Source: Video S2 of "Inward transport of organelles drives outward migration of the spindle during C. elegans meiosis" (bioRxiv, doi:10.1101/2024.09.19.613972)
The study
The authors film oocytes and newly fertilized meiotic embryos inside living, anaesthetised C. elegans hermaphrodites, and test what the motor kinesin-1 and its partner proteins do in positioning the meiotic spindle and organelles such as yolk granules.

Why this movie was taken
It follows kinesin light chain KLC-1 and yolk granules around ovulation and meiosis I, in a strain with endogenous kinesin heavy chain; no RNAi or auxin treatment is stated. Two panels show the same field. Left, greyscale: endogenously tagged KLC-1::AID::GFP. Right: yolk granules (endogenously tagged VIT-2, cyan), with mKate::tubulin (spindle) and mCherry::PH (plasma membrane) both in red. The on-screen label says VIT-2::GFP, but the caption says VIT-2::Halo, which is probably correct since GFP is on KLC-1. Spinning disk confocal, single focal plane, focus adjusted by hand during filming; 5 s between frames. The clock (min:s) runs from 00:00 to 26:55. Scale bar 10 µm.

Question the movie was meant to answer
Where is KLC-1 relative to the yolk granules, and do KLC-1, the yolk granules and the spindle change their distribution or position over time?

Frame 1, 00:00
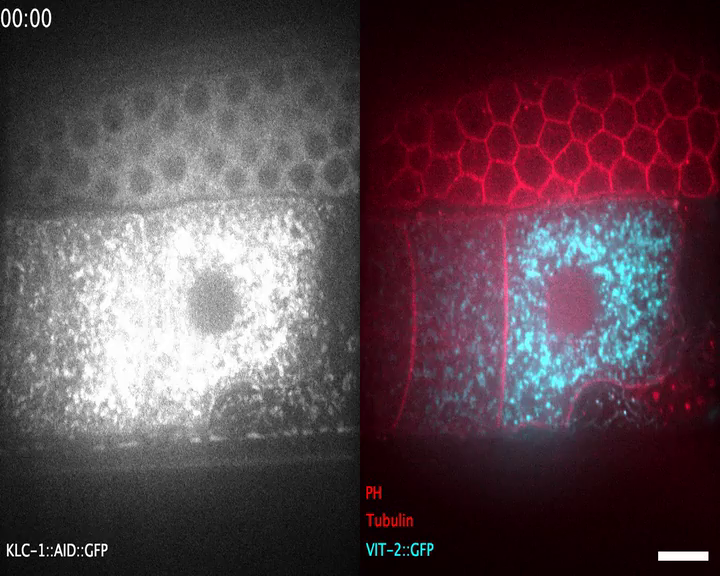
We are looking into the gonad of a living hermaphrodite. In the distal arm, syncytial germ cells form a honeycomb outlined by PH. Alongside lies a row of large proximal oocytes, which take up yolk lipoprotein (VIT-2) made by the intestine. The most proximal, or -1, oocyte normally matures in response to a sperm signal: its nuclear envelope breaks down, sheath cells push it into the spermatheca for fertilization, and it completes meiosis around a small acentrosomal spindle at the cortex. Kinesin-1 is a plus-end-directed motor, and KLC-1 is its light chain, commonly a link to cargo. The movie asks whether KLC-1 travels with yolk or spindle as the cell changes state.

The yolk-rich cell is probably the -1 oocyte, still before ovulation: it is blocky, pressed against its neighbour, with a large round nucleus and no spindle. Its yolk granules fill the cytoplasm, and VIT-2 is much weaker in the younger oocyte beside it. KLC-1 is excluded from the nucleus and coarsely granular through the cytoplasm, and it stays strong in that younger oocyte, so its level does not simply follow yolk load. Germ cells show only dim, diffuse KLC-1. Even with part of the KLC-1 signal saturated, its texture in the -1 oocyte matches the VIT-2 granules (correlation about 0.5, near zero if one image is displaced by 2 µm), so many KLC-1 clusters probably sit on yolk granules. The nucleus carries diffuse tubulin-channel signal, but its sharp edge and lack of fibres argue for an intact envelope.

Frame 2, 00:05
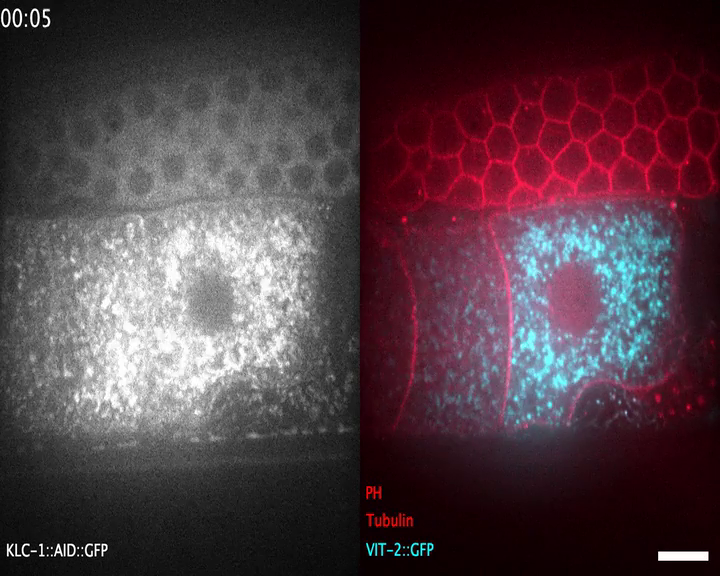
The -1 oocyte has not visibly moved to a new stage in these five seconds. Its nucleus still excludes KLC-1 and yolk granules with a sharp edge, no spindle has formed, and the cell remains beside its younger neighbour rather than entering the spermatheca. The nuclear tubulin-channel signal persists without a clear increase, so nothing indicates envelope breakdown.

KLC-1 looks dimmer in both oocytes and slightly in the germ cells, while VIT-2 stays about as bright. A loss shared by different cells this quickly is more likely bleaching or a change in illumination or focus than protein loss, and the altered oocyte boundary and nuclear outline fit a slight shift in plane or tissue position. With less saturation, KLC-1 resolves into coarse clusters around the nucleus and through the cytoplasm, and these coincide with VIT-2 granules far more than chance allows. The match is incomplete, as expected if KLC-1 coats the granule surface and the two signals are recorded moments apart. The younger oocyte's strong clusters lie among only faint VIT-2 puncta, so KLC-1 may load onto vesicles before they fill with yolk.

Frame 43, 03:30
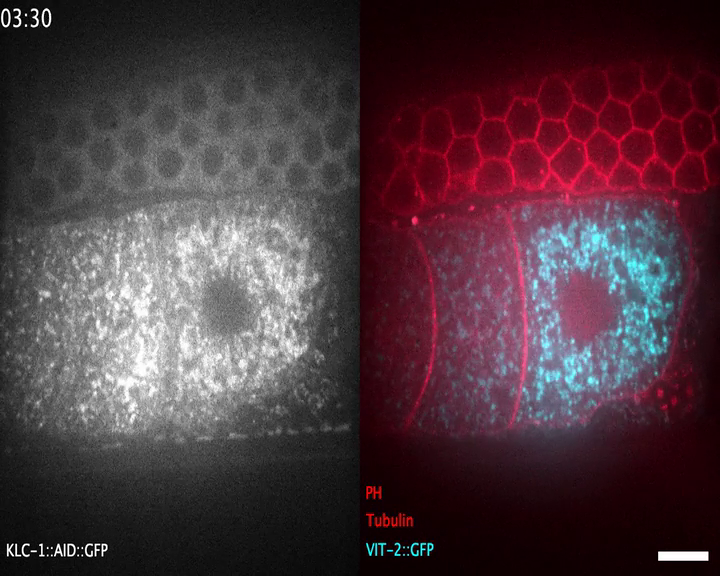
The -1 oocyte has not begun to mature: after three and a half minutes its nucleus still excludes KLC-1 and yolk with a smooth edge, and no microtubule fibres have formed. Yolk granules keep much the same arrangement. They fill the cytoplasm around the nucleus and are somewhat sparser just inside the face touching the younger oocyte, but that rim is already there by 00:45 and does not deepen, and yolk near the upper edge is unchanged. So the inward packing by kinesin-1 known from meiotic embryos is not seen starting here.

KLC-1 resolves better now, and its clusters match VIT-2 granules at the scale of single granules (correlation about 0.57, near zero when displaced), which makes yolk granules the probable carriers of much of the clustered KLC-1 in this cell. KLC-1 also stays dense and clustered on the younger oocyte's side of the shared face.

The proximal lower corner becomes rounder as the notch pressed into it shrinks, consistent with movement of the neighbouring somatic tissue. The younger oocyte's nucleus, briefly in plane, also carries tubulin-channel signal, so that signal belongs to intact oocyte nuclei here rather than to breakdown.

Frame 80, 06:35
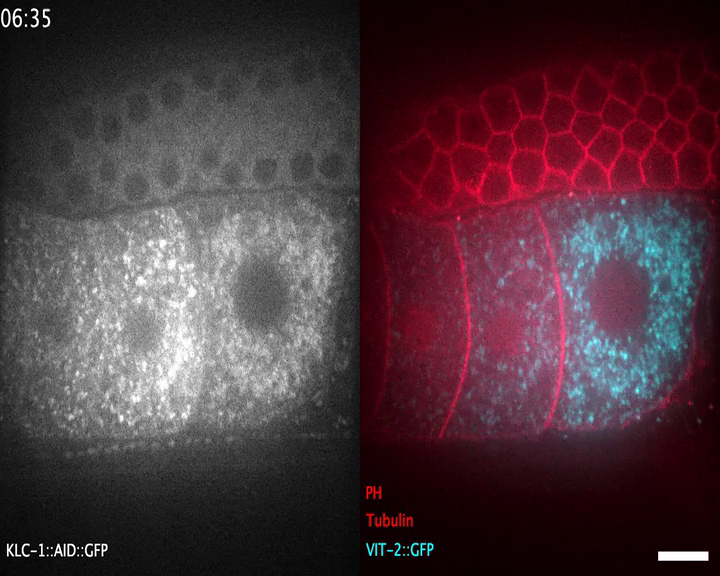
The -1 oocyte is still in prophase, with its nuclear envelope apparently intact: the nucleus is a smooth oval that sharply excludes KLC-1 and yolk, and no spindle is present. The nucleus looks larger because of a focus shift at about 04:00-04:25, which also brings younger oocyte nuclei into view; these carry tubulin-channel signal too.

KLC-1 looks brighter and coarser in the younger oocyte than in the -1 oocyte, especially along the shared face. This does not show KLC-1 dispersing from the mature cell: there its granularity is steady and it still matches the VIT-2 granules as closely as before (correlation about 0.5 to 0.6). Plane and illumination probably account for much of the contrast. Yolk remains granular around the nucleus and sparser near the younger oocyte. The oocyte row shifts about 8 µm proximally, but the germ cells shift about 7 µm with it, so the animal or stage drifted and neither ovulation nor sheath contraction is needed to explain it.

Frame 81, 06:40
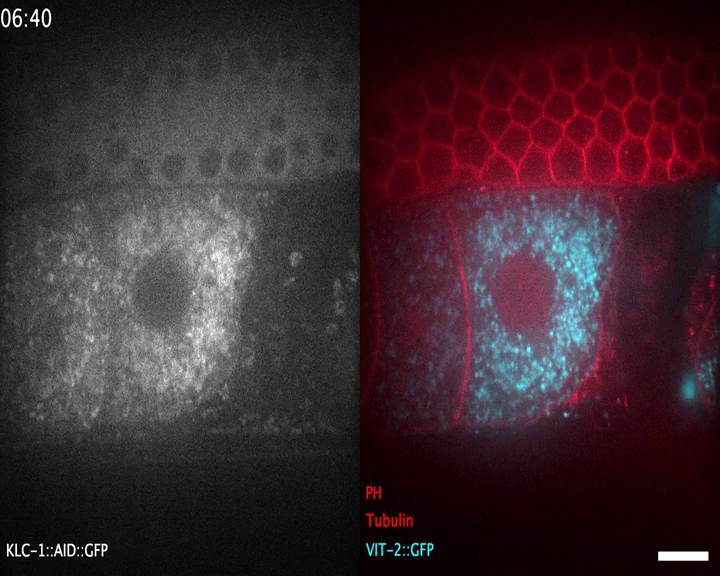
The oocytes have not ovulated. The whole gonad, germ cells included, shifts distally by about 18 µm with neighbours keeping their order, so the animal or stage moved rather than the oocyte. The shift exposes what lies proximal to the yolk-rich cell: a dim region with no oocyte, probably spermatheca, and beyond it granular, membrane-labelled material that could be uterine contents. This supports calling the cell the -1 oocyte, poised beside the spermatheca. Its smooth nucleus still excludes KLC-1 and yolk, and no spindle has formed.

KLC-1 and VIT-2 are both densest between the nucleus and the proximal face and sparse along the younger oocyte's face, and they still match at the scale of single granules, so the shared territory is more than common exclusion from the same regions. The younger oocyte's bright KLC-1 clusters fade to about half within five seconds, too fast for protein turnover, and its faint VIT-2 halves with them; uneven illumination or focus explains this. The few KLC-1-channel spots in the dim region may be somatic granules or autofluorescence.

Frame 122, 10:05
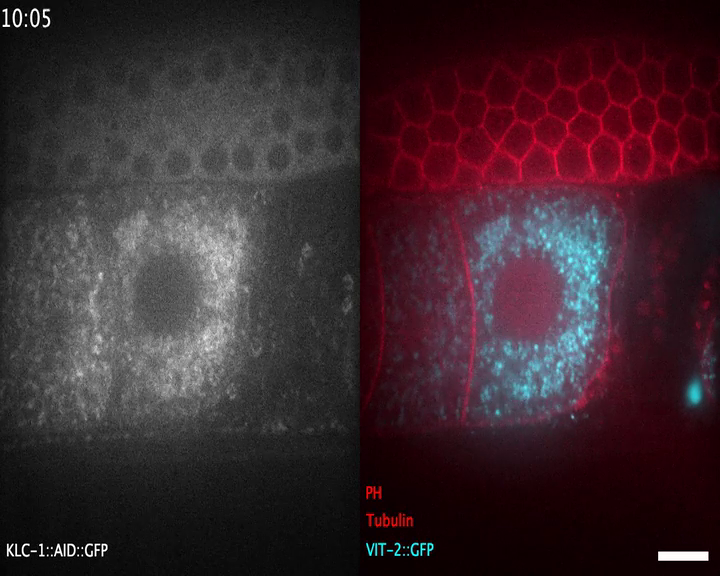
The -1 oocyte is still waiting beside the probable spermatheca. Its nucleus remains a distinct compartment that excludes KLC-1 and yolk, and no spindle or ovulatory movement appears, so meiotic maturation has not visibly progressed. The nuclear profile becomes somewhat broader and rounder, but with manual focusing this could be a deeper section rather than swelling.

The cytoplasm reorganizes modestly. Yolk granules leave a clearer gap above the nucleus, separating a small distal patch from the dense proximal mass, and KLC-1 shows a matching patch and gap. Within these territories KLC-1 and VIT-2 continue to match granule by granule, as expected if KLC-1 rides on yolk granules. Yolk also lies slightly farther from the upper and proximal membranes, but too little to establish inward transport.

In the younger oocyte, bright KLC-1 clusters reappear along the shared face, and they coincide with VIT-2 puncta that are only faint. They may be vesicles still poor in yolk; in other work KLC-1 and KCA-1 can mark and pack vesicles that contain no vitellogenin [PMC13692239]. Focus still affects how prominent these clusters look.

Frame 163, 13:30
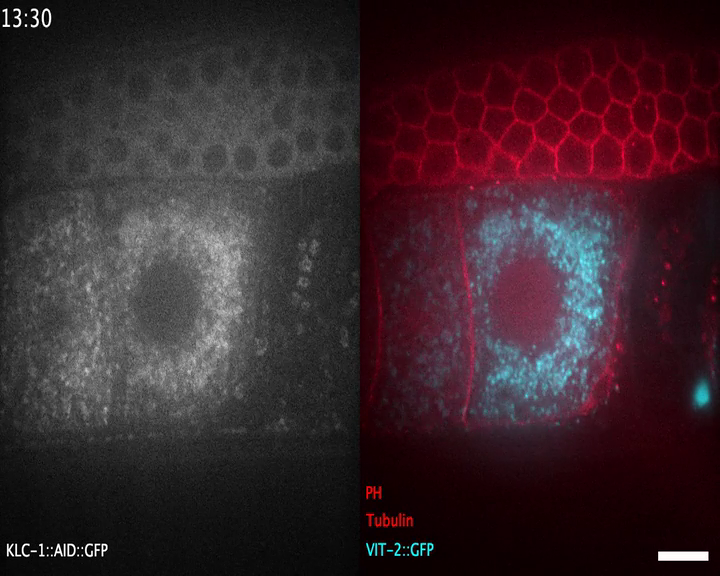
The -1 oocyte remains arrested before nuclear envelope breakdown: its nucleus still excludes yolk and KLC-1, no spindle has assembled, and the cell stays beside the probable spermatheca. Its nuclear profile becomes slightly taller, but the younger oocyte's nucleus also comes faintly into section, so a deeper focal plane explains this more simply than swelling.

The yolk gap above the nucleus fills in, leaving the distal patch continuous with the dense proximal mass. KLC-1 closes its matching gap, so the two again follow the same broad territory. The gap I noted at 10:05 was therefore not a stable partition. Slow cytoplasmic movement or the focus change could have closed it; neither shows active transport. The younger oocyte's KLC-1 clusters spread more evenly along the shared face, still without equally strong VIT-2.

Several KLC-1-channel spots in the dim region now resolve as a row of rings, with puncta nearby in the membrane/tubulin channel. They may be autofluorescent somatic vesicles or sperm.

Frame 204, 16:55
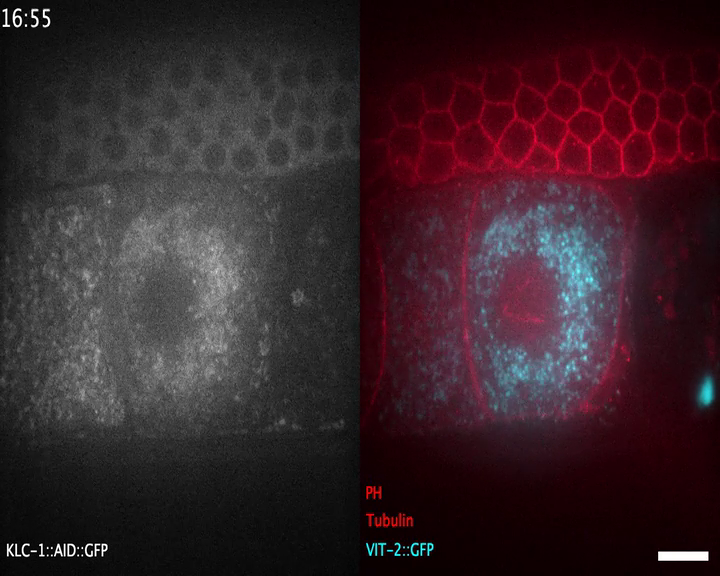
The -1 oocyte now matures: its nuclear envelope is probably breaking down and meiotic spindle assembly is beginning. The nucleus shrinks in profile and loses its smooth edge. A faint fibre appears inside it by 16:20, followed by brighter, angled fibres by 16:55. These are most likely microtubule bundles. In other work, C. elegans oocytes build an acentrosomal spindle from bundles that form as the envelope disassembles.

The cell rounds from a block into an oval mainly after 15:45, consistent with the cortical remodelling that precedes ovulation. The younger oocyte's KLC-1-rich cytoplasm spreads into the vacated lower corner. The mature oocyte has not entered the probable spermatheca.

Yolk granules remain outside the nuclear region and denser proximally. This does not argue against breakdown: in other work, ER sheets go on excluding yolk granules from the nuclear and spindle region after the envelope opens [PMC11222656]. KLC-1 shows no enrichment on the fibres, and its border with the nuclear region softens, perhaps because soluble KLC-1 is entering. Its clusters still match VIT-2 granules almost as closely as before (correlation about 0.5), so KLC-1 has not left the yolk as the spindle starts to form. The clusters look finer than the neighbour's, though focus may contribute.

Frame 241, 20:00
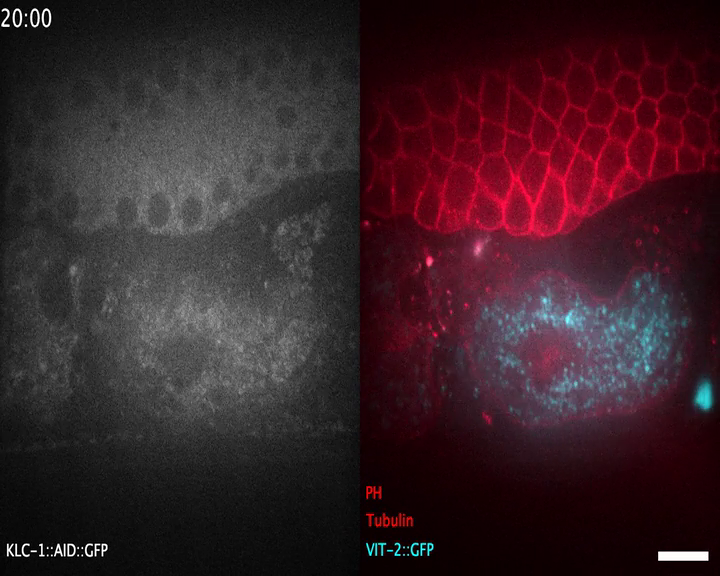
The mature oocyte is now ovulating. Until about 19:00 it stays a tall oval while microtubule fibres persist and rearrange in its nuclear region. By 19:30 its distal side bulges deep into the younger oocyte, and by 20:00 the cell is elongated along the gonad axis, its front about 12 µm farther proximally. Sheath contraction is probably squeezing it. The notch behind its yolk-filled leading lobe is probably the spermathecal neck, so entry appears partial. The ring-bearing cluster ahead is displaced beside this lobe, supporting its being spermathecal cells or sperm, and the germline sags into the vacated space.

The yolk-free region shrinks and yolk granules encroach on it, consistent with envelope loss letting cytoplasm in, although changed depth could contribute. The fibres give way to a small, diffuse tubulin patch, not yet a recognizable spindle. KLC-1 flows forward with yolk and softens around the nuclear region, without visible enrichment on the microtubules. Sharing this bulk deformation does not show kinesin-driven transport.

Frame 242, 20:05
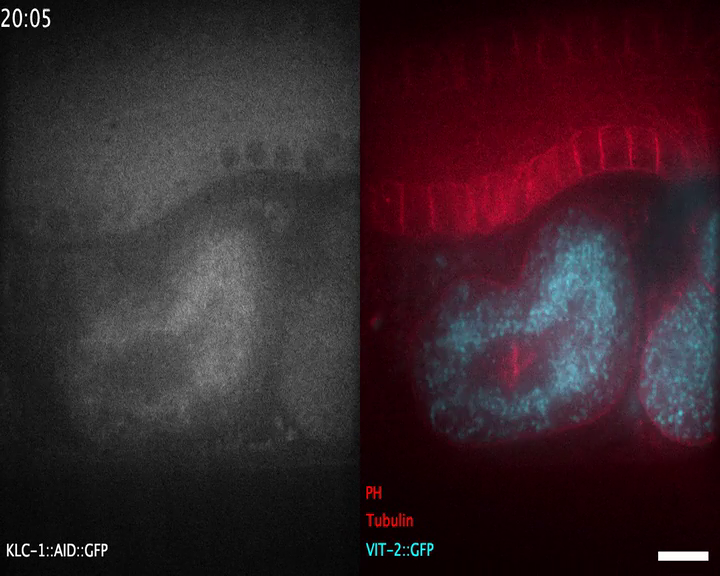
The oocyte is still mid-ovulation with its meiotic spindle assembling, but most of this five-second jump is a refocus plus a distal shift of the tissue by about 15 µm, which takes the oocyte's front back by roughly 9 µm. The deeper-looking section reveals a straight microtubule bundle about 8 µm long with an angled branch, so the diffuse patch I described at 20:00 was probably out-of-focus fibres, not their disappearance. The bundles lie within the yolk-poor former nuclear region, well away from the cortex, without clear bipolar shape.

A deep bend separates this region from the yolk-rich leading lobe, consistent with squeezing toward the spermatheca, though entry remains uncertain. A second yolk-filled cell appears proximally, probably an embryo already in the uterus. Its yolk reaches its membrane, whereas the oocyte's leading lobe has a thin yolk-poor rim, perhaps early inward packing.

KLC-1 again follows the yolk-rich cytoplasm, with no enrichment on the bundles; its smoother appearance is probably partly blur. The proximal cell has abundant yolk but dimmer KLC-1.

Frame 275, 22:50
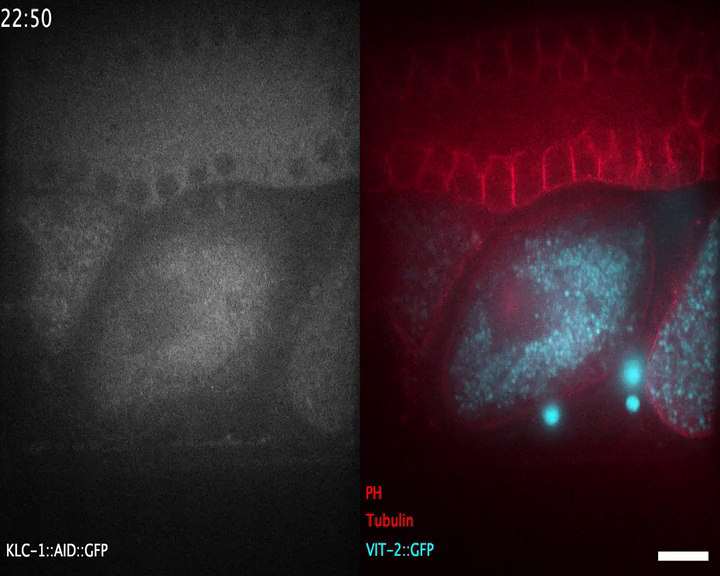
The oocyte completes ovulation, and its spindle moves toward the distal cortex. By 20:20 the bend is gone and the cell is a smooth oval, separated from the younger oocyte by a dark band, which fits full entry into the spermatheca. Fertilization itself is not visible.

The angled microtubule bundles give way after 21:00 to a compact, dimming patch, either tightening into a spindle or leaving focus. Measured within its own cell, the patch approaches the oocyte's distal membrane steadily, from about 15 µm at 20:25 to about 8 µm at 22:50, so stage drift is excluded, although the dimming means its depth also changes. Over the same minutes the yolk ring thins and opens on that side while a yolk-poor rim persists, unlike in the uterine embryo. Spindle moving outward as yolk packs away from the cortex is the pattern attributed to kinesin-1 in other work [PMC12598504]; nothing here tests the motor, and cell reshaping could contribute.

KLC-1 still lies over the yolk-rich cytoplasm, without spindle enrichment, but its granule-scale match with VIT-2 weakens, falling to about half its 16:55 strength by 22:50. KLC-1 stays coarsely clustered in the younger oocyte, so partial release from yolk granules is likely here, with blur contributing. Intense VIT-2 droplets outside the oocyte have no KLC-1-channel counterpart, supporting the Halo label.

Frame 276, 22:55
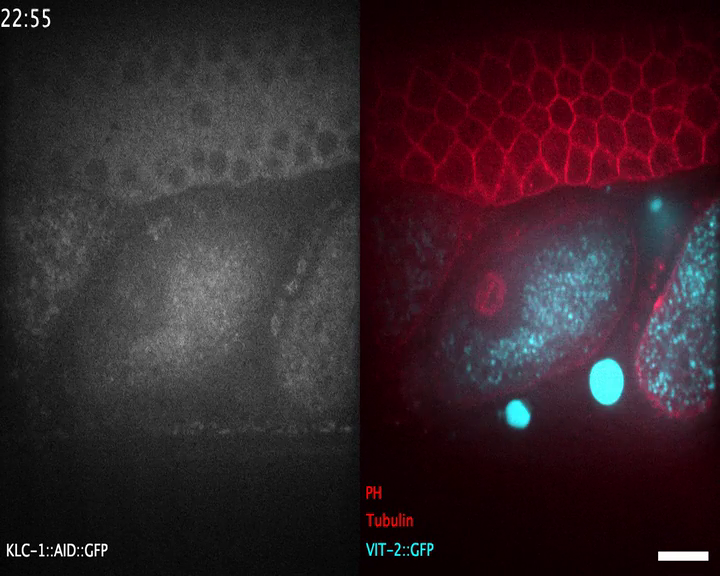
The oocyte has a compact meiosis I spindle, which this refocus brings into section. The whole tissue changes plane in five seconds (germ cells now appear as a honeycomb, and the extracellular yolk droplets are cut wider), so assembly did not happen in this interval. The patch at 22:50 was the out-of-focus spindle, and the loose bundles had tightened by then. Tubulin forms a closed oval, roughly 6 by 9 µm, around a dim core; the core probably holds chromosomes that exclude tubulin, though an oblique or end-on view is possible.

The spindle lies in the yolk-poor distal cytoplasm, its centre about 6 µm from the distal membrane, near but apparently not touching the cortex. The small distal step within these five seconds comes with the refocus, so it adds no evidence of translocation.

Yolk granules occupy a proximal mass with a wide clear rim, strengthening inward packing, since the uterine embryo's granules still reach its membrane in this plane. KLC-1 is brightest over that mass but as a haze: VIT-2 granules are resolved here, yet KLC-1 tracks them only about half as strongly as before ovulation, so blur alone does not explain its smoothness. It is not enriched on the in-focus spindle.

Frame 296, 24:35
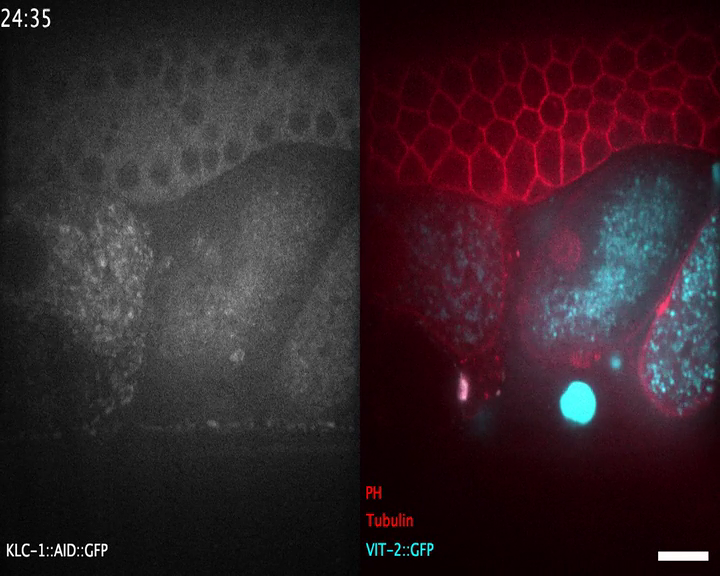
The ovulated cell is being compacted and shifted proximally, probably by spermathecal contraction, while the younger oocyte moves into the space behind it. Most of this happens between 23:45 and 24:20: the cell's distal end withdraws, its long axis steepens and it pushes up the germline edge. The germ cells and uterine embryo move far less, so stage drift cannot explain it. A gap still separates the cell from that embryo, so it has not visibly entered the uterus.

The spindle travels about 17 µm, but with its cell and yolk, so this is carriage. Its centre stays roughly 5 µm from the cell's own distal membrane, in the yolk-poor pocket, which fits a spindle already held near the cortex. It stays compact and rounded; its dimmer, softer outline is probably defocus.

Yolk granules form a curved band around the pocket and keep a clear rim, so inward packing survives the squeeze. KLC-1 becomes a faint haze over that band, and from about 24:25 short KLC-1 foci stand out inside the spindle, the first sign that some KLC-1 now resides there. The younger oocyte's coarse clusters brighten as it enters the plane, so some of the contrast between the two cells could reflect focus.

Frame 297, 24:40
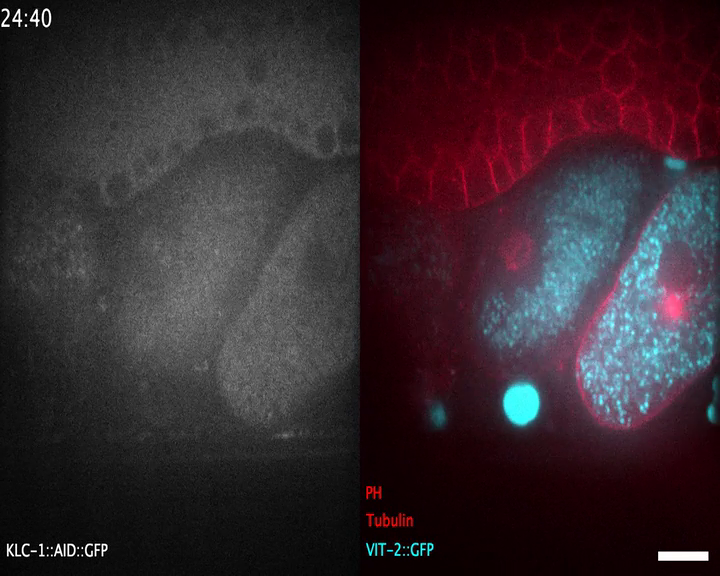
The meiotic cell has not visibly changed stage; a stage shift and refocus account for most of this five-second jump. Its spindle, the extracellular yolk droplets and the germ cells all move roughly 12 µm distally together, so this is not spindle translocation. The spindle remains a compact ring around a dim core in its yolk-poor distal pocket, and the yolk granules keep their curved band and clear rim.

The refocus reveals the uterine embryo's stage: a round compartment excluding yolk and KLC-1, probably a nucleus or pronucleus, lies beside an intense tubulin focus, probably a centrosome with its aster. That makes the embryo post-meiotic, and its dispersed yolk suggests that inward packing is temporary, as known from other work [PMC13692239].

KLC-1 now looks at least as strong in this embryo as in the meiotic cell, so the dimmer level I noted at 20:05 was probably depth-related. KLC-1 is smooth over both yolk-rich regions. On the meiotic spindle its foci persist through the change of plane, whereas the embryo's probable centrosome shows none.

